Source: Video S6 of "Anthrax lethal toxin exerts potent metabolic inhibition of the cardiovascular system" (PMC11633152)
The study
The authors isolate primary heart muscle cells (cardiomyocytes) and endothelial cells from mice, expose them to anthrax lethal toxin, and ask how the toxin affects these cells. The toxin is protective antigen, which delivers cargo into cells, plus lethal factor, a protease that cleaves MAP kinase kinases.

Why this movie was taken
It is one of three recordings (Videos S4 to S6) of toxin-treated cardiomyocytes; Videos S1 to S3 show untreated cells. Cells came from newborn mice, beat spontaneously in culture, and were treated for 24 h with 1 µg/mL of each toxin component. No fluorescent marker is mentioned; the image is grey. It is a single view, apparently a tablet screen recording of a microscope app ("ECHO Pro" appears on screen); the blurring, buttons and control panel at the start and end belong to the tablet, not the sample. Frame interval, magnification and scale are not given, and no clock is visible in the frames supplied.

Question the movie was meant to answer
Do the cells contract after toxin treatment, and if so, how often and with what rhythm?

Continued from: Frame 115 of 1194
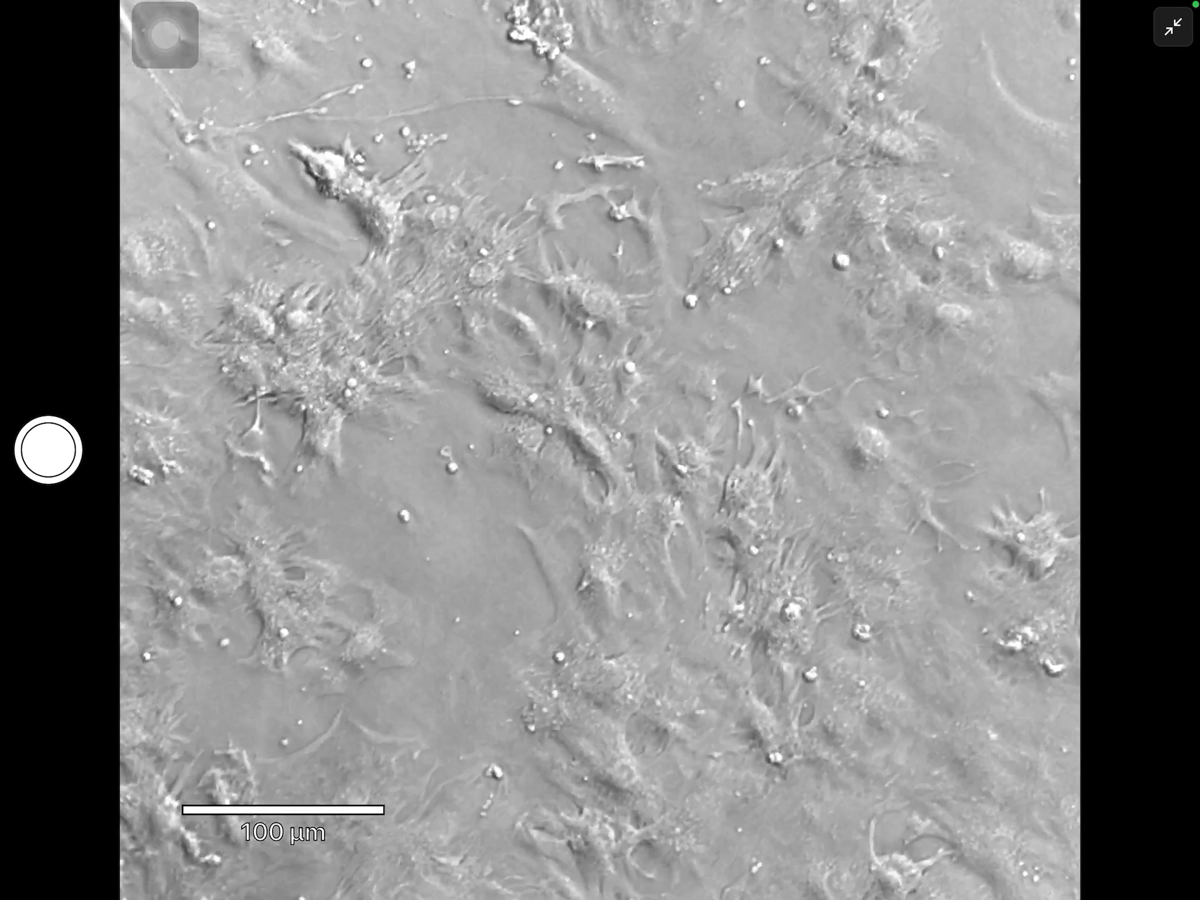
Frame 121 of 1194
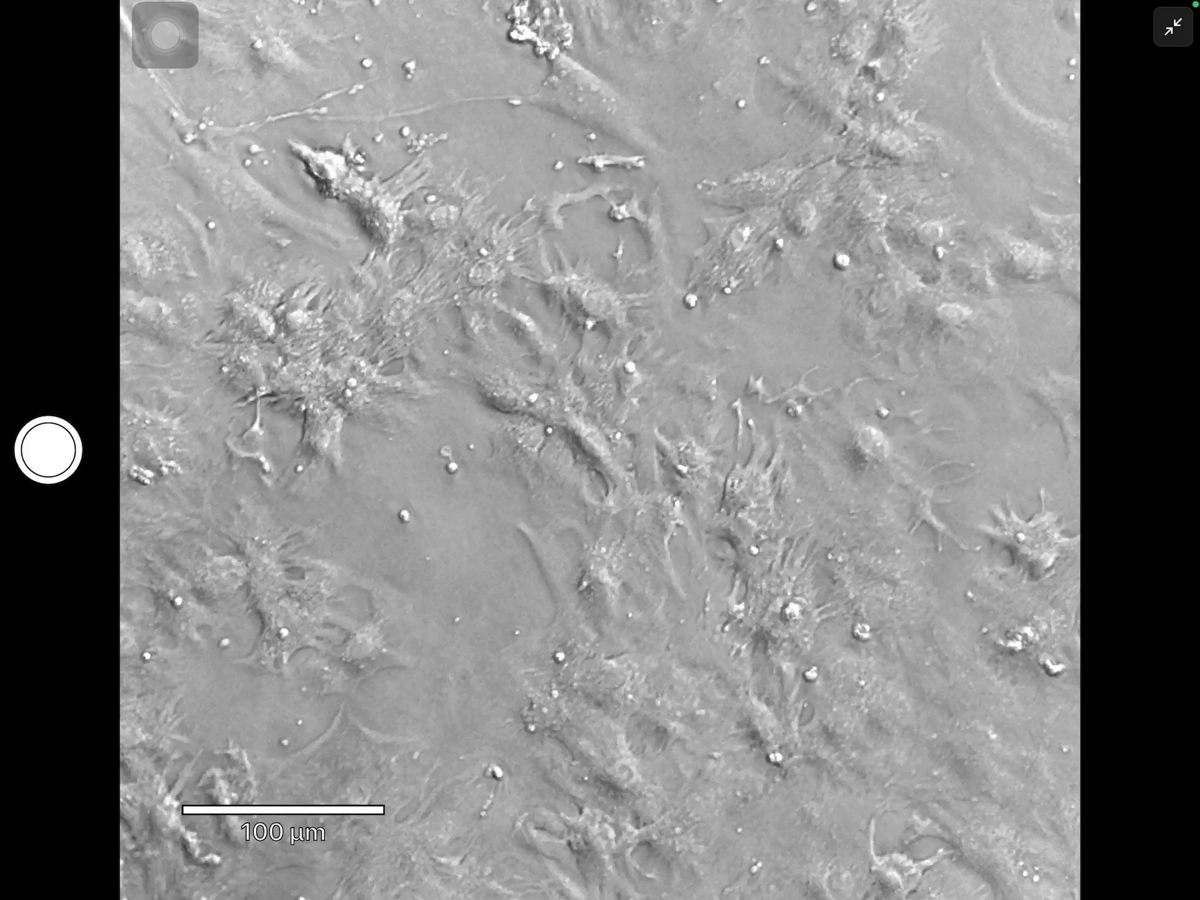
The cardiomyocytes are almost entirely at rest here, with no new twitch. The large ridged group, its paired rounded swellings, the oval opening at its margin and the stalked process below keep their spacing; only the cell at the edge of the view drifts back from its earlier displacement.

This pause after scattered single-cell twitches fits cells that fire rarely and independently. Mechanical quiet does not have to mean electrical quiet: with no calcium or voltage dye, the still cells could be releasing small sparks of calcium too weak to shorten them visibly. The stretch is too short to say whether a shared rhythm is absent or only between beats.

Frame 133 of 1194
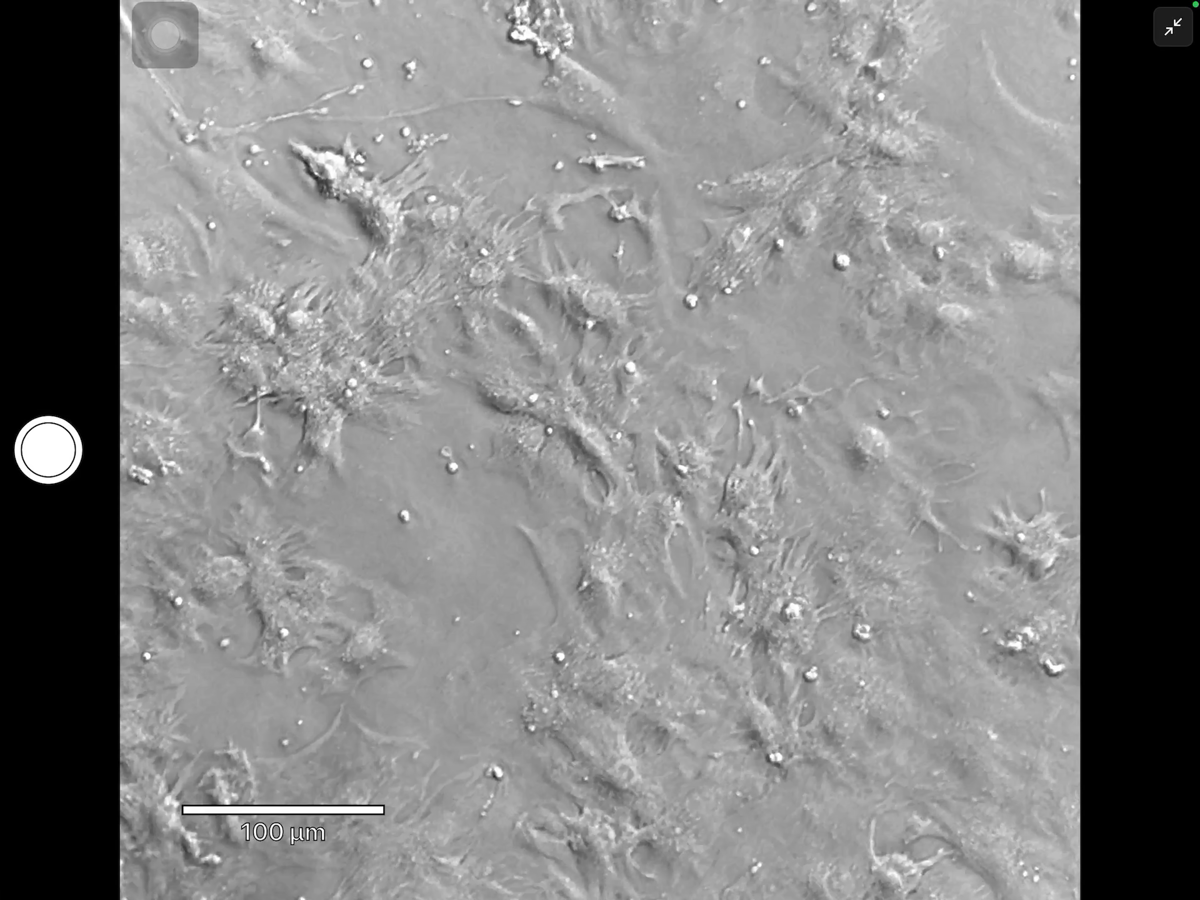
Another cell in the flat sheet with several nuclear swellings contracts alone, moving about 1.2 µm and largely relaxing within several frames, while the swellings around it stay nearly in place. The cell at the edge of the view is displaced again by about 0.6 µm shortly afterwards. The lone rounded cell below the sheet and the spiky cell beyond hold still.

A different patch of the sheet contracts from the one before, so this is not one pacemaking cell repeating. Several cells are probably releasing calcium or firing independently, and the excitation stays local. The lone cell adds little about rhythm, because it could be a non-muscle cell. There is still no beat shared across the field.

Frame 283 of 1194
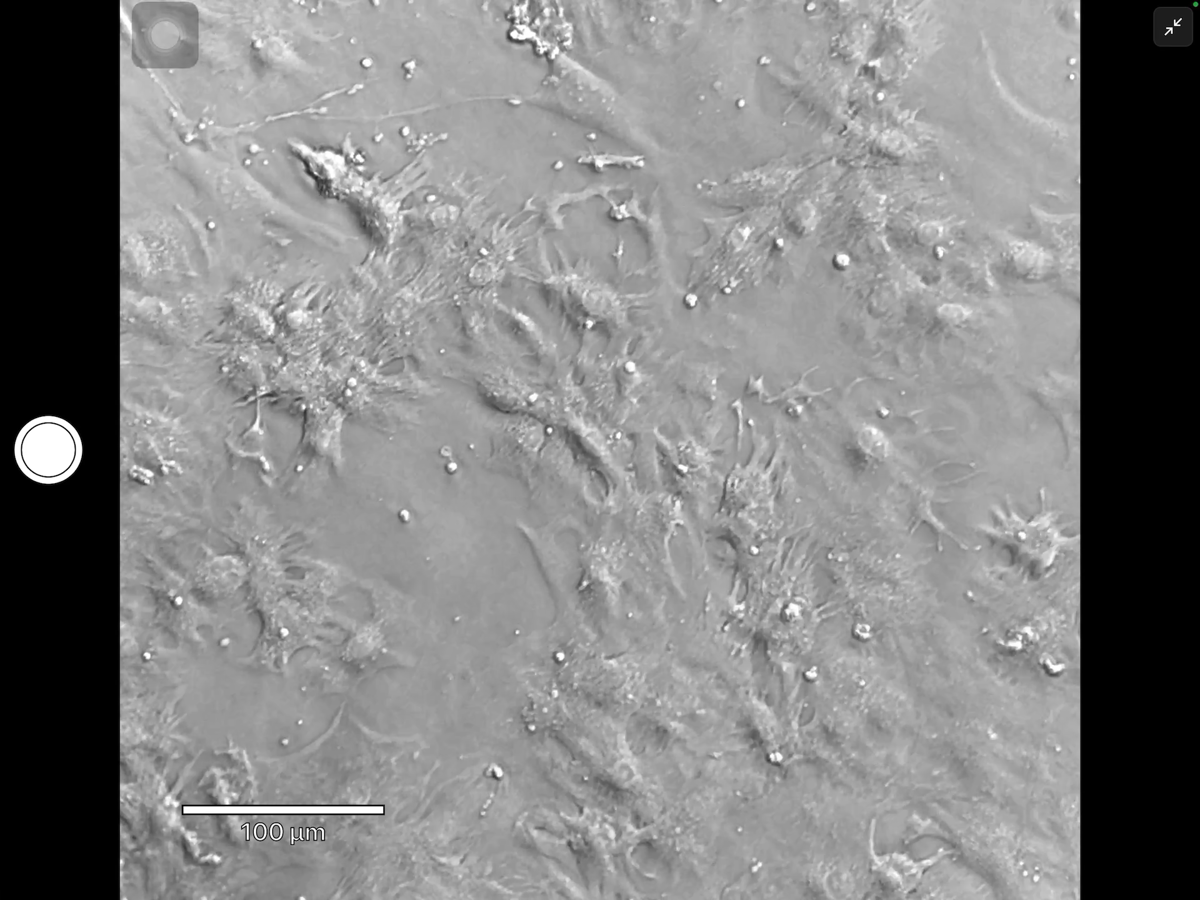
The cardiomyocytes twitch one at a time, with no shared beat. About twenty local contractions appear in this stretch, each confined to a patch of a few tens of micrometres, up to about 1.5 µm in extent, and over within several frames. They arise in the large ridged group, the thick elongated cells, the flat sheet and other groups, at unrelated times. As the interval ends, the spiky cell and part of the comb-like group are themselves in mid-twitch.

The contractile machinery therefore works in many cells after 24 h of toxin; what is missing is coordination. Spontaneous calcium release from overloaded or leaky stores typically gives such local, asynchronous twitches, and in other cardiac preparations it can also trigger action potentials if it depolarises the membrane enough. Independent pacemaking in poorly coupled cells is the alternative. Their spread, attached shape argues against widespread contracture or detachment.

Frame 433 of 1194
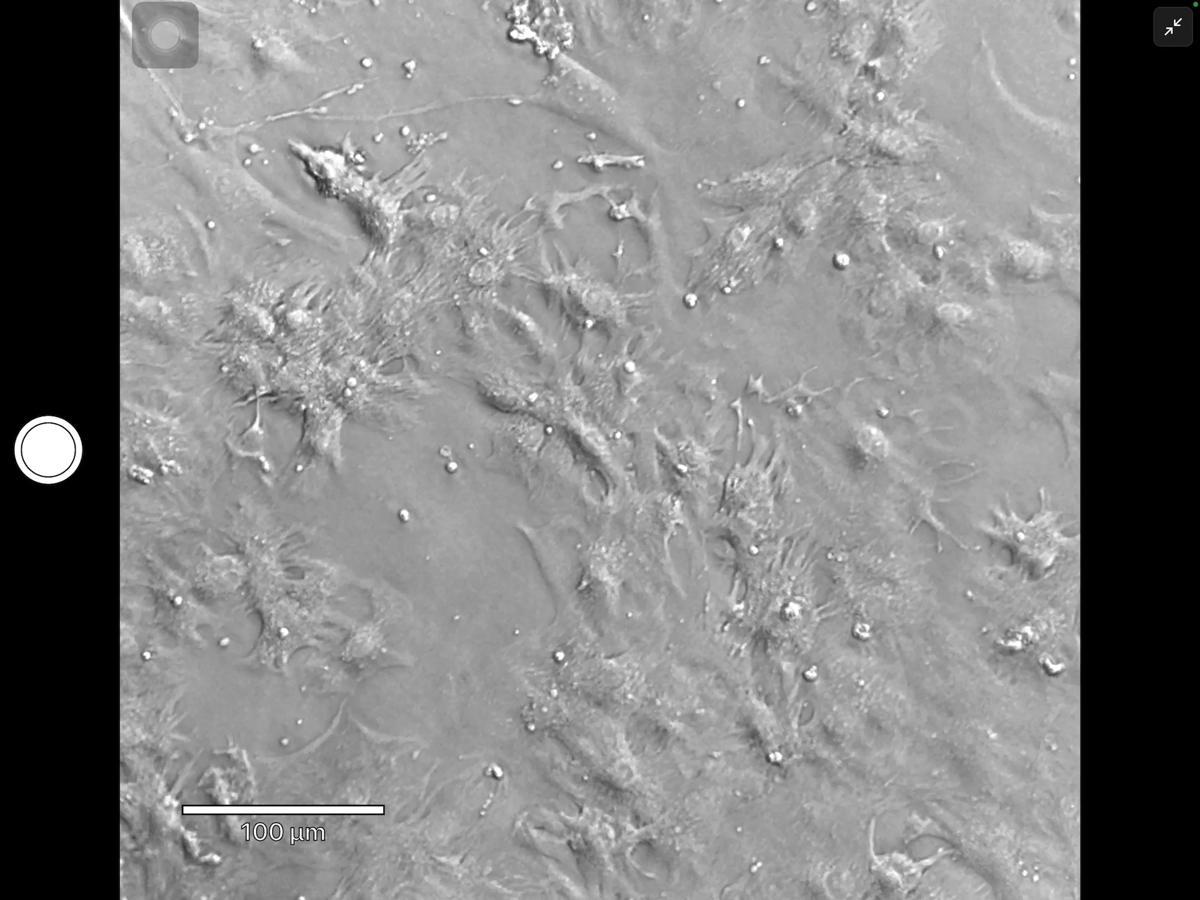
The cardiomyocytes make their first shared beat. After more than a dozen further single-cell twitches, groups across the field shorten together around frame 381 and relax within about ten frames. In the large ridged group opposite sides pull inward by 1 to 2 µm, and the flat group below, the comb-like group, the thick elongated cells and the upper sheet move at the same moment, with the smooth areas between them still. All then return to rest and stay there.

Contraction that appears everywhere within two frames is too well aligned for independent cells, so an action potential probably spread through gap junctions, including through thin cells that look like gaps. The excitable network has survived the toxin in this field. The preceding local twitches may mean that a spontaneous calcium release finally brought some cell to threshold, but the trigger itself is not visible. One isolated beat after a long silence suggests a pacemaker that rarely reaches threshold.

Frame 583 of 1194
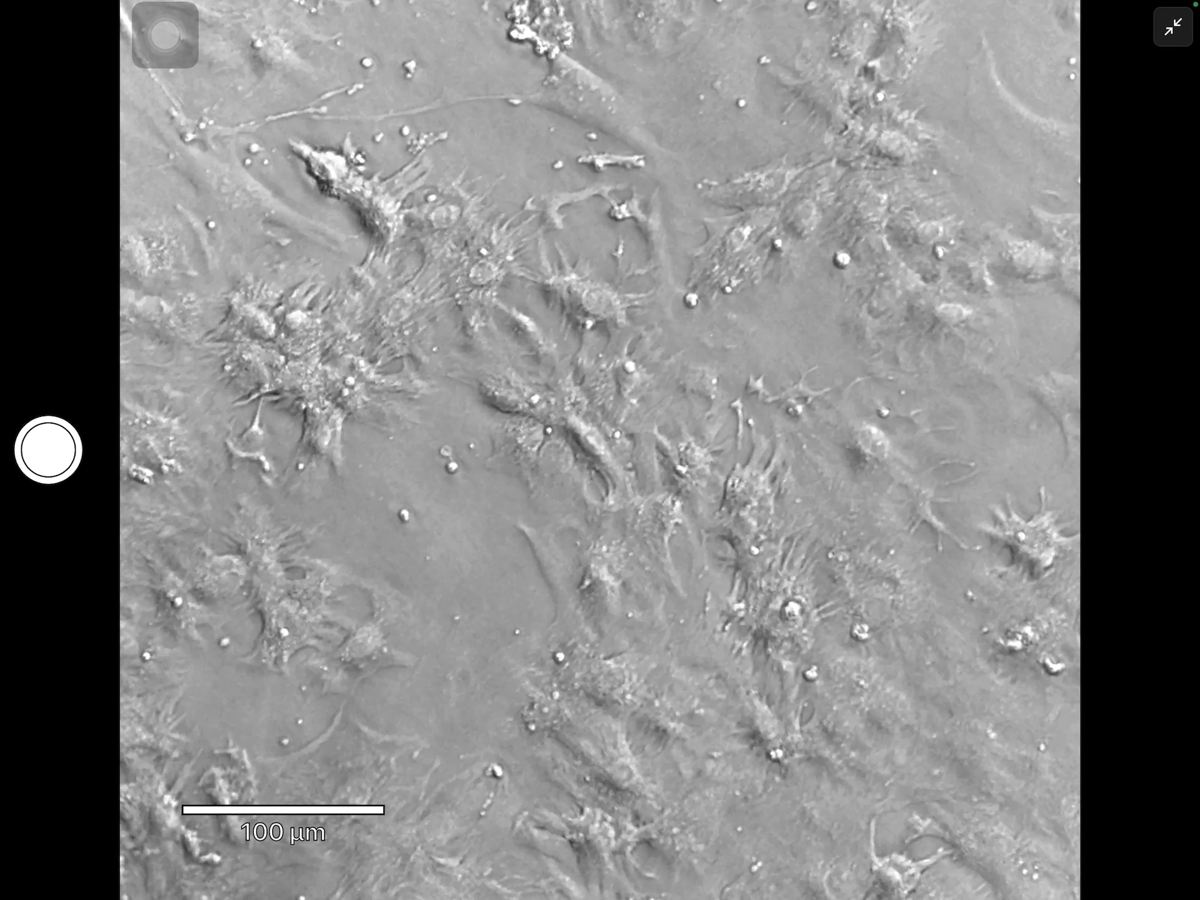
The cardiomyocytes switch from rare beats to a steady rhythm. A second shared beat comes around frame 463, about 82 frames after the first, and a third around frame 532. This time the cells do not fall silent: the groups beat again about every ten frames, six times by the end of the interval, when they are caught shortened. The same cells move in the same inward pattern each time.

The irregularity is in timing, with long gaps followed by an abrupt run, while the size of each beat hardly changes. A pacemaker crossing threshold only occasionally, then entering repetitive firing, or a re-entrant circuit, could do this; the movie does not show which. During the run the cells start each beat before fully lengthening, so some shortening remains between beats. Calcium removal may be too slow for this pace: in isolated adult mouse cardiomyocytes, lethal toxin prolonged relengthening (PMC2954163), although fast beating alone could leave the same residue.

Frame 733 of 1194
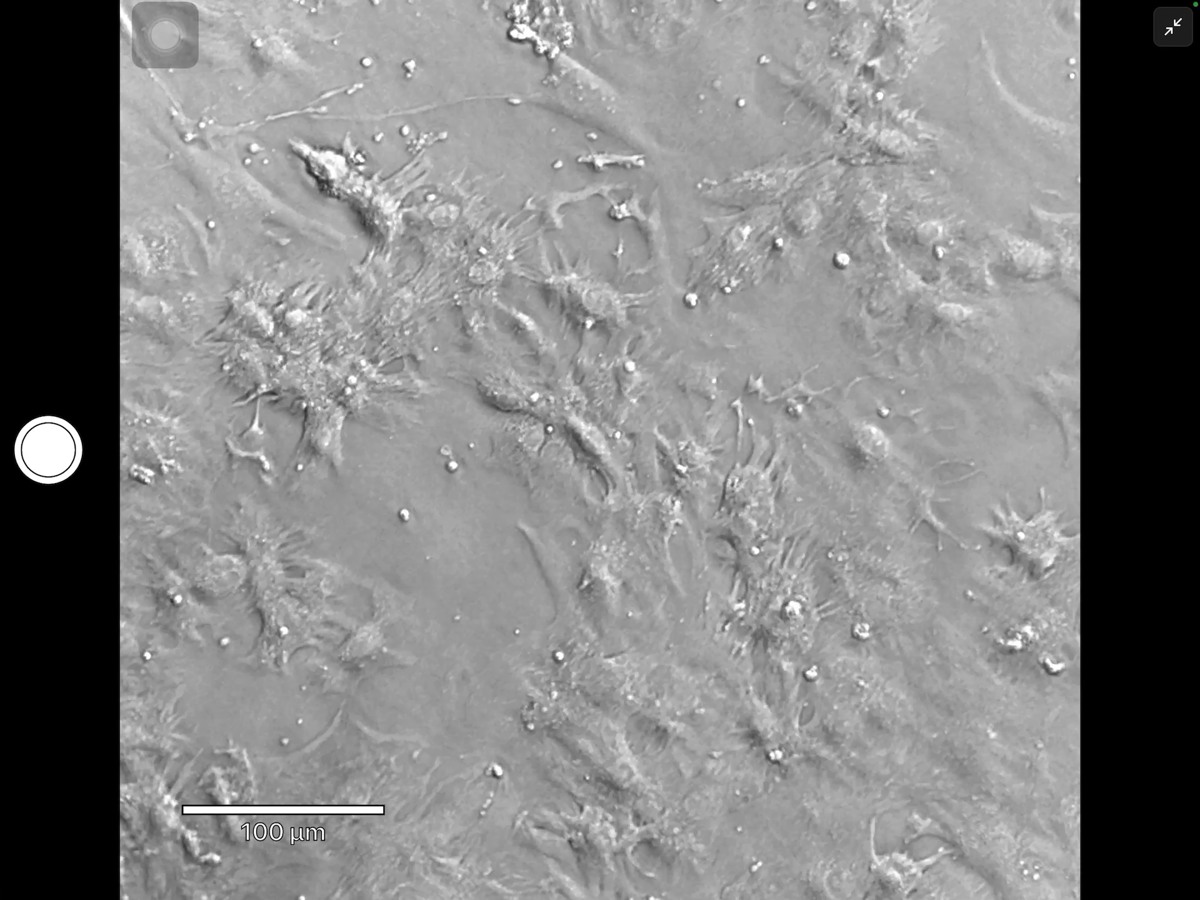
The cardiomyocytes beat together and regularly through this interval, about fifteen times, one beat every ten frames or so. The large ridged group shows it best, drawing in by 1 to 2 µm and easing out each time; the flat group, the thick elongated cells and the sheet across the open area move with it. The lone rounded cell does not move measurably and may not be cardiac muscle.

If the recording runs near 30 frames per second, this is about three beats a second. Clusters of mouse primary cardiomyocytes in another study averaged one beat every 1.25 s (PMC8178324), so the present run would be fast, not slow. The shared timing means gap-junction coupling, calcium release and the myofilaments all still work in these groups. The toxin's mark, if any, would have to lie in the earlier silence and irregular start, which points to the control of pacemaking more than to the contraction itself.

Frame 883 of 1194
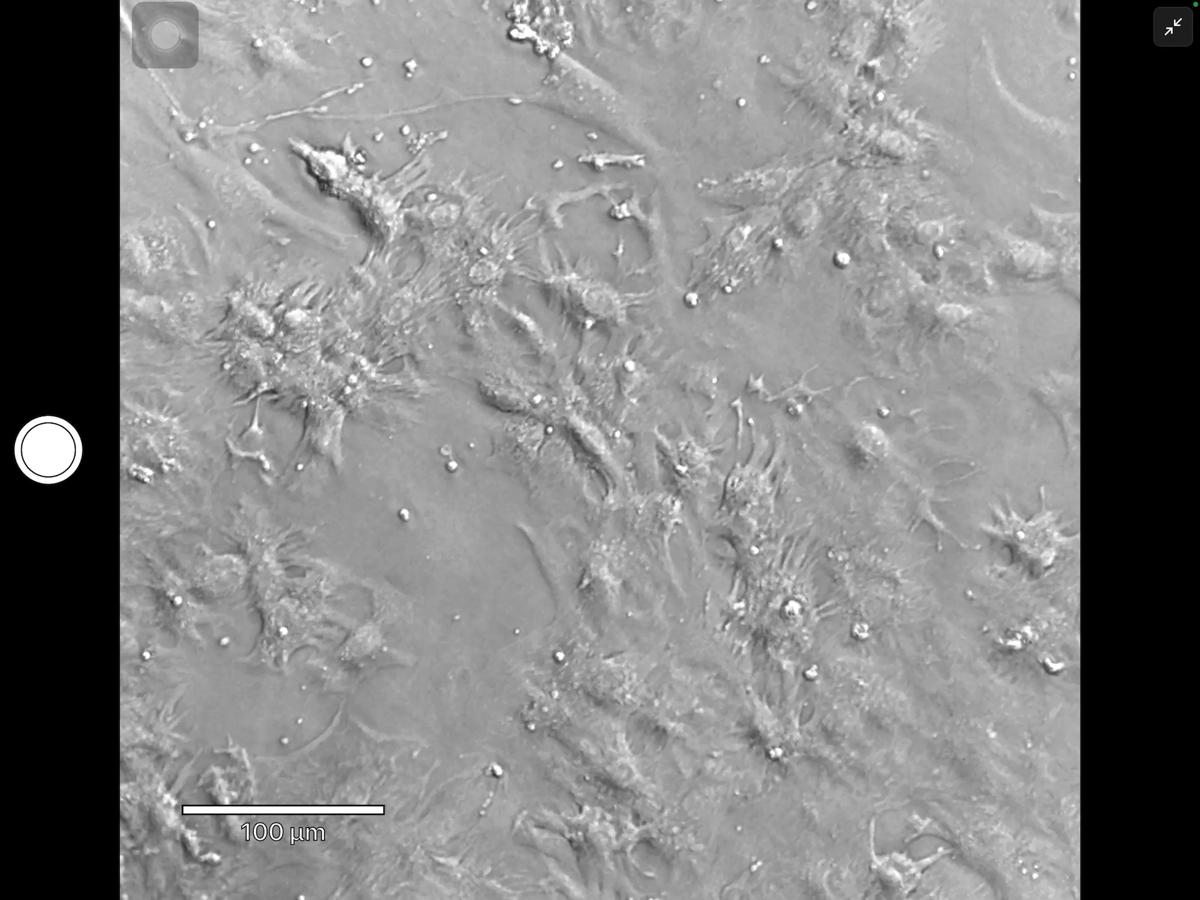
The cardiomyocytes keep a steady shared rhythm, about fifteen more beats at roughly ten-frame intervals, and are shortened at the final moment of the interval. No beat is skipped and none comes conspicuously early. The average shortening in the most active areas stays around 0.7 to 0.8 µm, so force output shows no clear fading over this run.

Sustained beating needs ATP, refilled calcium stores and working SERCA in every cycle, so energy failure or emptied stores cannot explain the earlier silence in a simple way. Between beats the cells still hold a little shortening compared with their earlier resting position, consistent with calcium not falling fully before the next beat.

In other work, lethal toxin in mice acts chiefly on cardiomyocytes and vascular smooth muscle (PMC11861023, citing an earlier study), so a direct effect on these cells is plausible, but this interval shows preserved function.

